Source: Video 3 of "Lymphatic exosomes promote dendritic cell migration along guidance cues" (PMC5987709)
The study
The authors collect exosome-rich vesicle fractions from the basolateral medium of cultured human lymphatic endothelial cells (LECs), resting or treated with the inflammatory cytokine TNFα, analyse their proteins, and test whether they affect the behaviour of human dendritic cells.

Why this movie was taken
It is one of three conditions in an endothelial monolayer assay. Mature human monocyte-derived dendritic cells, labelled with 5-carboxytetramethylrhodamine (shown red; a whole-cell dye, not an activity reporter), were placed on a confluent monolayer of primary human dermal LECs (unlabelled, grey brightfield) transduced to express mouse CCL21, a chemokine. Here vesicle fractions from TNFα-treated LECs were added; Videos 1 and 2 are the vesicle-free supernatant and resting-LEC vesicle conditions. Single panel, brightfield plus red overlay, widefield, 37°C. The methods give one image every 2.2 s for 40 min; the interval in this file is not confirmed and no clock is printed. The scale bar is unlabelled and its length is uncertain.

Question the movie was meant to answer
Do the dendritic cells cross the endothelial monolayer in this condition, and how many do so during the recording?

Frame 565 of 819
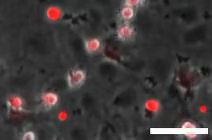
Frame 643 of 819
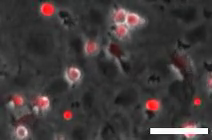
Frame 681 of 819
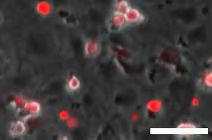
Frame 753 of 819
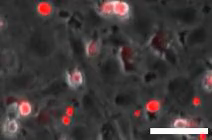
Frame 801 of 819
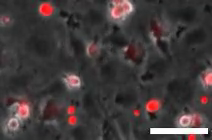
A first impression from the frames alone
Two rimmed cells begin losing their rim only after a flattened cell has been lying next to them. Seen: the stationary upper cell kept a full rim for hundreds of frames. The flat central cell came to lie beside it by about frames 515-565, and the upper cell's rim fades from about frame 570. At the far left, the companion loses its rim and spreads a lobe only after its partner had flattened alongside it. Inference: a cell beneath the endothelium could loosen a junction or detach endothelium from below, lowering the barrier for a neighbour above. This differs from reuse of the same gap, because the central cell had entered elsewhere. With two cases, coincidence is easily possible.

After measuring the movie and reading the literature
Two immune cells crossed beside already-crossed neighbours
Two dendritic cells lost their bright rim after a neighbour that had already crossed the endothelium lay beside them, but three other labelled cells beside crossed neighbours kept theirs and four cells went down with no such neighbour in view, so help from below is not shown.

Not established first: no junctions are visible, one field cannot support shuffled pairings, and the crude rate comparison is indecisive (2 of 5 onsets near a flat cell, P about 0.18; a check plus hand calculation).

Crossed dendritic cells are flat and dim, while those on top are round with a bright rim, a reading the Video 3 legend supports. The question is whether a crossed cell helps the next one down.

The sequence is real for the upper cell. Its rim held for over 500 frames. A flat cell closed from 27 px (frame 441) to 16 px (501), and the rim broke at about 529, falling to 23 by 801. Controls kept their rims, excluding bleaching or drift. At far left, the partner flattened by about 400 and the companion lost most of its rim by about 645.

The counts do not support the causal reading. Of five labelled rimmed cells beside flat cells, two lost their rim and three kept it: low-left for 178 frames within 18 px, the trio cell for 74, and the lower-right ring cell by eye. A pale ring cell also kept its rim but may not be a labelled dendritic cell. Three of five losses here, and the only one in Video 2, had no flat neighbour in view. Within these recordings a flat neighbour is neither required nor sufficient.

Some measurements favour the first reader. The upper cell's break came about 28 frames after the flat cell reached 16 px and was much steeper than the earlier drift. That drift had partly recovered before arrival, so it is weak evidence that crossing had already begun. A flat-cell-side sector was among the first two to fade, although the directly facing one was not. Raw rates per observation are higher near flat cells, but flat cells exist only later in the movie. The kept-rim exposures are short, one ending with the movie.

The far-left pair is confounded, since both cells touched on top before either crossed. A shared easy site would explain their succession, and dendritic cells do prefer multicellular junctions in lymphatic endothelium, though the companion's lobe emerged on the opposite side. No site was resolved here.

The source paper counts crossings; the text, Figure 4d-e and supplement examined do not analyse neighbours. The nearest print result is that first-wave neutrophils promote second-wave adhesion nearby, with diapedesis efficiency unchanged.

Seen: the order of events in two cells, and counterexamples in both directions. Inferred: variable waiting times with shared sites. Untested: any loosening from below.

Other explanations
1. Loosening from below (first reader). For: order in 2 cells, close timing in 1, raw rates. Against: 3 of 5 labelled neighbours kept their rim; 4 losses over two movies without a flat neighbour; the flat cell does not overlap the upper cell's centre, and the fade goes on after it leaves, though a lasting opening would allow that. Mechanism untested. About 12%.

2. Shared site or gap reuse for the far-left pair. For: the cells touched on top before either crossed. At lower right, a rim-less reddish body lies beside the ring cell at 773-819, where an earlier cell emerged. Against: the companion's lobe leaves on the opposite side. About 45% likely to contribute to that pair; it forms part of the best explanation.

3. The flat cell moves towards a spot where the upper cell is already pressing down. For: slow dimming before arrival. Against: partial recovery at about 445-540. About 8%.

4. Optical effect of the neighbour's body and halo. It contaminates the far-left trace. For the upper cell the fade outlasts the neighbour's departure and red falls too. Under 5% for that cell.

5. Bleaching or focus drift. Control cells do not fade. Under 3%.

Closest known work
PMC10407253 (opened by passages), nearest: first-wave neutrophils promote second-wave adhesion nearby on endothelium through apical filopodia. Same: an earlier leukocyte favours later ones locally. Differs: acts on adhesion, diapedesis efficiency unchanged, cells not followed after diapedesis.

PMC11294460 (opened by passages): dendritic cells cross lymphatic endothelium preferentially at multicellular junctions; cites traces guiding later neutrophils. Same cell type and barrier; supplies the shared-site rival. No effect of a cell underneath in the passages read.

PMC8437435, PMC9827561 (abstracts): crossing hotspots. PMC8167051, PMC5810271 (abstracts): crawling below endothelium. PMC5437727 unavailable.

Left as new: nothing established; only an untested timing coincidence in one usable cell.

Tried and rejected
Bleaching and focus drift: rejected by control cells. Halo artefact: rejected for the upper cell, not for the far-left companion. Sector test: mixed. Exposure test: indecisive. Pale ring cell: dropped from the count for weak label. Upper-cell near time in a check includes a transient flash at about frame 181 and was not used. Flat-cell detector in Video 2: rejected as non-specific. Far-left companion trace and the trio track before frame 535: discarded.

